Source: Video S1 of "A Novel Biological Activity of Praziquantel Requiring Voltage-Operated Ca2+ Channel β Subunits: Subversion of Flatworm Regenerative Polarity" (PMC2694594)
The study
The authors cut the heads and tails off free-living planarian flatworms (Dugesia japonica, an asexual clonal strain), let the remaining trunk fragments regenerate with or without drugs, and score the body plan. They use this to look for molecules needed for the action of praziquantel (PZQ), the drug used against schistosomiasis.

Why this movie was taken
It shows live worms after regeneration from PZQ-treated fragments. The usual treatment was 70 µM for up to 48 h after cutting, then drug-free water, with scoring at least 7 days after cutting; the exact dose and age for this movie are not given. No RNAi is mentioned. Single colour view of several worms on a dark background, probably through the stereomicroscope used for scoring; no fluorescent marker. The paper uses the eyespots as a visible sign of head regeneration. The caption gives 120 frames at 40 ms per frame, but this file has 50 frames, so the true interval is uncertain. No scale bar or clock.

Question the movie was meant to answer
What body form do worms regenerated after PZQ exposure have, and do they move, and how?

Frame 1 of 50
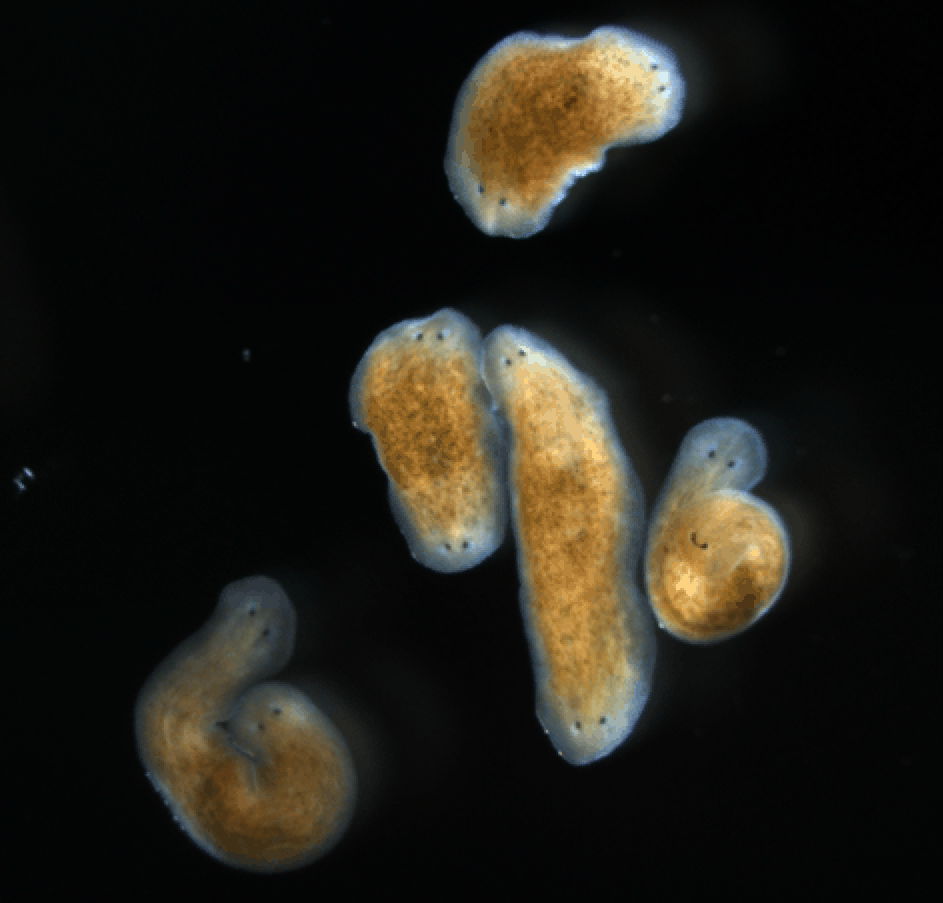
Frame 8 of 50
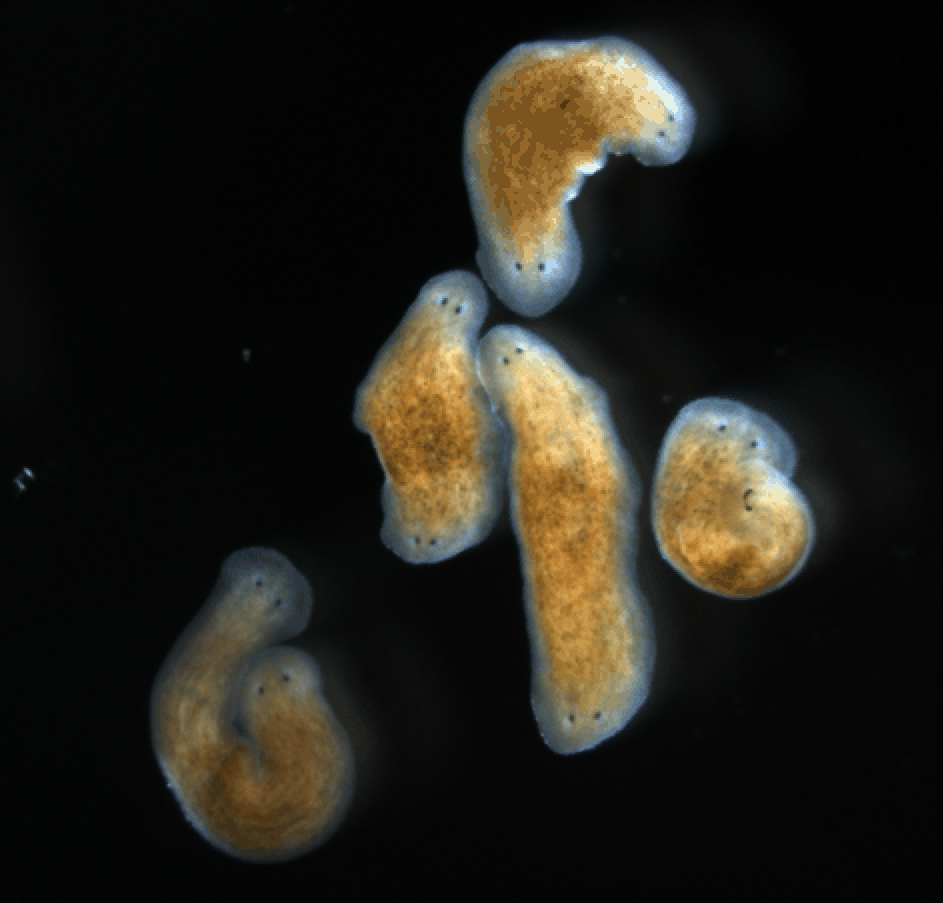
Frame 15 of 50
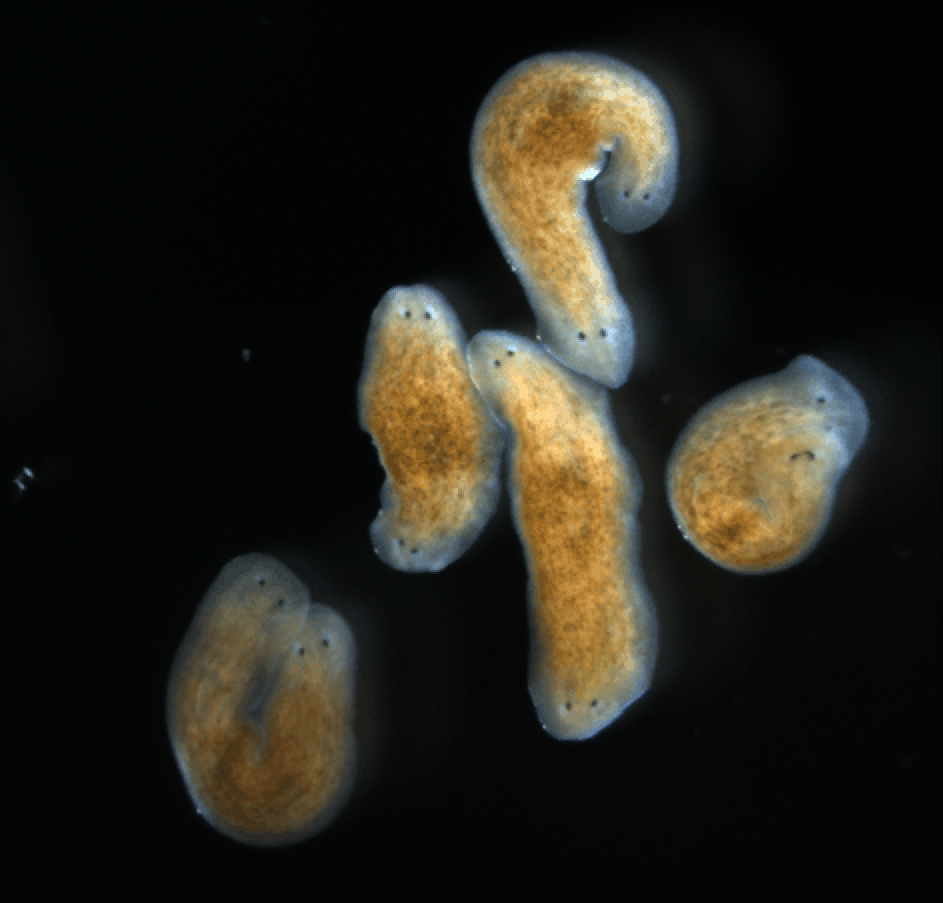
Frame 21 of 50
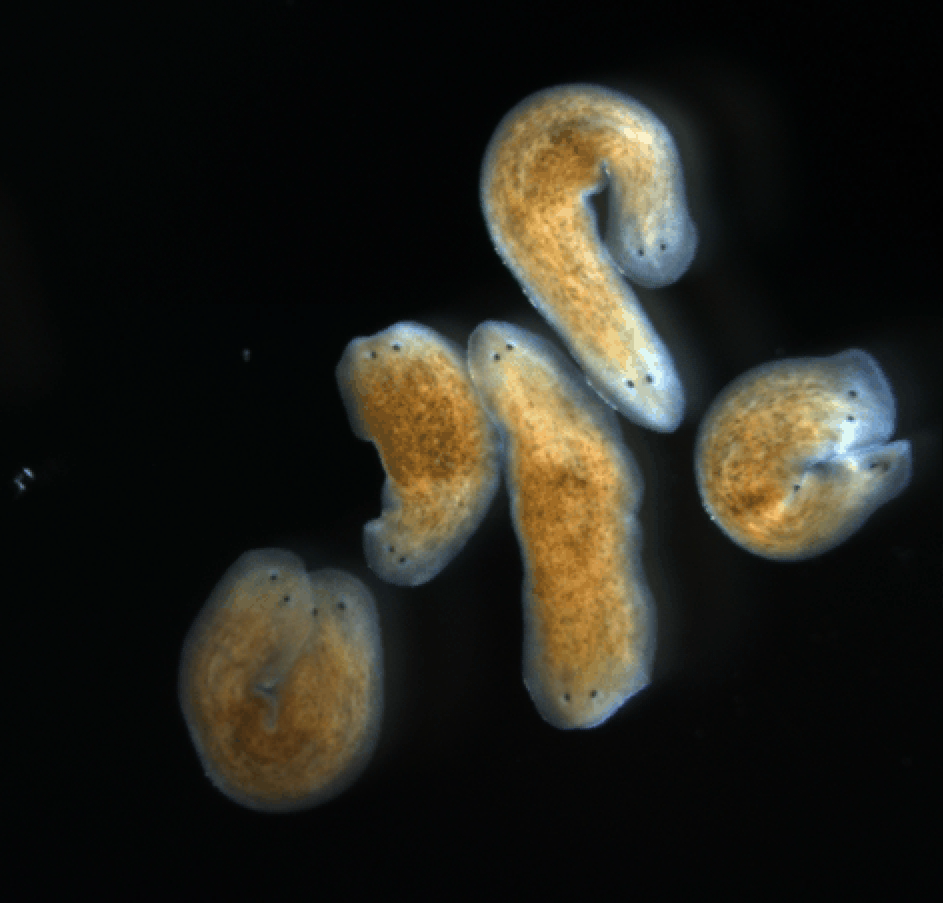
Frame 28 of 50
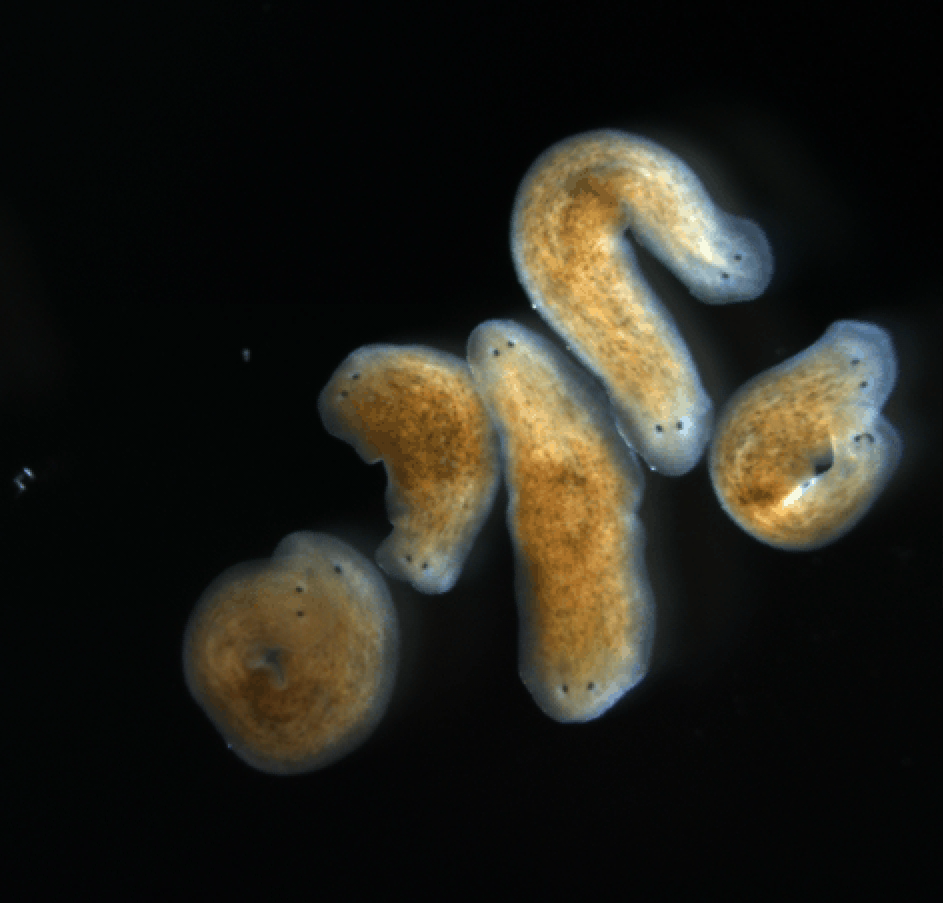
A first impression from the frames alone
One head of a bipolar worm has eyespots joined by a pigment arc. Seen: a dark comma or C with darker ends turns with the coil (frames 1-15), sits on a separate pale tip (17-20), and resolves into two close-set spots with an arc (28-31). The worm's other head has two discrete spots, so the animal serves as its own control. Established: eye spacing and eye-field separation depend on midline patterning, and pigment-cup cells come from eye progenitors. Inference: this head acquired head identity, but its midline or eye-field separation is incomplete or its optic pigment cells are misplaced. This would be a milder patterning error separate from the polarity change. Which head is ectopic cannot be told, and the bridge becomes faint in some later frames.

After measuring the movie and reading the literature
One two-headed worm's eyes joined by dark bridge
In one of ten heads in a movie of drug-induced two-headed flatworms, a dark band joins the two eyes, while the other nine heads have two separate eyes; the cause was not tested.

What could not be tested comes first: there is no stain, no later time point and no untreated sibling, so neither the tissue identity of the bridge nor any effect of PZQ can be shown.

What is seen: in 1 of 10 heads in Video S1, two dark eye-like ends are connected by a curved dark band. It is present while the worm is coiled, as it turns, and when that head lies flat. I measured the weakest darkness on the darkest path between the spots, relative to the spots. In the joined head the median was 0.36 over 34 frames, and about 0.41 in the 24 with strong spots. Eight heads of other worms had medians of 0.00-0.10, and the worm's own other head 0.00-0.11 in nine good frames between 1 and 30.

Not everything agrees. The bridge nearly vanishes at 30-33 and is weak at 37-42. Some endpoints were wrong. In later frames the other head was missed and the test scored gut texture at up to 0.35, so it is unreliable where spots are weak; there I rely on the crops, which show two separate spots. The bridge is darker and greyer than its surroundings but lighter than the eyes. Eye pigment is the best reading, as an inference.

The first reader's midline explanation is only partly supported. The eyes are closer than in the same worm's other head (0.17-0.19 against 0.23-0.26 of head width), which favours it. But the spacing is ordinary among the other heads (0.12-0.23), and a head with closer eyes has no bridge. Straying pigment cells, immature eyes or a chance variant fit as well. By the protocol both heads are regenerated, so the other head is a comparison, not an untouched control.

The paper does not mention joined eyes in the passages searched. All seven figures were viewed; PZQ heads show separate eyes where resolvable, and Figs 3, 6 and 7 have no eye images. The other three movies are RNAi worms and showed none in the frames viewed.

The nearest known result is Smed-prep RNAi, where two eyes appear to fuse with normal slit; zic-1, FoxD and ptc knockdowns also give cyclopia. What remains new is a single bridged head in a PZQ two-headed worm: real, minor and of a familiar kind. Counting bridged eyes in many treated and control heads, with arrestin and slit staining, would decide whether it matters.

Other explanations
Is the bridge real pigment?
1. Fold or shadow (about 7%): against, same place between the eyes in coiled, turned and flat views. For, nearly vanishes at 30-33 and is weak at 37-42.
2. Gut or body pigment lying between separate eyes (about 12%): against, darker and greyer than the tissue around it, in the pale head zone. For, weaker than the eyes, and gut texture can score 0.25-0.35 on the test.
3. Compression or focus blur merging close spots (about 6%): against, the out-of-focus worm's eyes stay separate and a closer pair is separate.
If real, what caused it? None tested:
4. Immature eyes still condensing: age not given; against, the other head is already separated.
5. Partial cyclopia from weak anterior pole or midline: eyes are closer than in the own other head; against, ordinary spacing among all heads.
6. Chance regeneration variant unrelated to PZQ: no untreated sibling count, cannot be excluded.

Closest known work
Nearest: PMC2858555 (opened, passages). Smed-prep RNAi gives cyclops worms in which the single eye appears to be a fusion of two, with slit expression normal; it also cites slit cyclops. Same: joined eyes in a regenerated head, possible without midline loss. Differs: knockdown, S. mediterranea, single eye rather than two spots and a bridge.
PMC4081000 (opened, passages): zic-1 RNAi, cyclopia in about 25%, a hypomorphic defect.
PMC3886891 (opened, passages): FoxD and weak ptc RNAi; cyclopic heads.
PMC3154955 (opened, passages): optic cup progenitors; no bridge in passages read.
PMC3930560 (opened): PZQ bipolarity follow-up; no match for eye, cyclop or midline.
PMC8057570 (opened, passages): posterior heads with eyes; no joined eyes in passages.
PMC5743782 and PMC5469732 (opened by search terms): no joined eyes found.
Left as new: only that one PZQ two-headed D. japonica worm has a bridged pair in one head. Open papers only, by keyword.

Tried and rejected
First spot detector crashed; its rerun was swamped by gut spots. Tracking of the joined pair failed at frame 6, so hand endpoints and then windowed automatic detection were used; no pair was found at frame 24. The other head's track drifted by 28 and was lost at 31; later windows landed on gut texture, so its late measurements are withdrawn. The lower-left worm, first judged by eye, was measured. Unusually close eyes were rejected as the general explanation because a closer pair has no bridge. No other PZQ movie exists to test repetition.

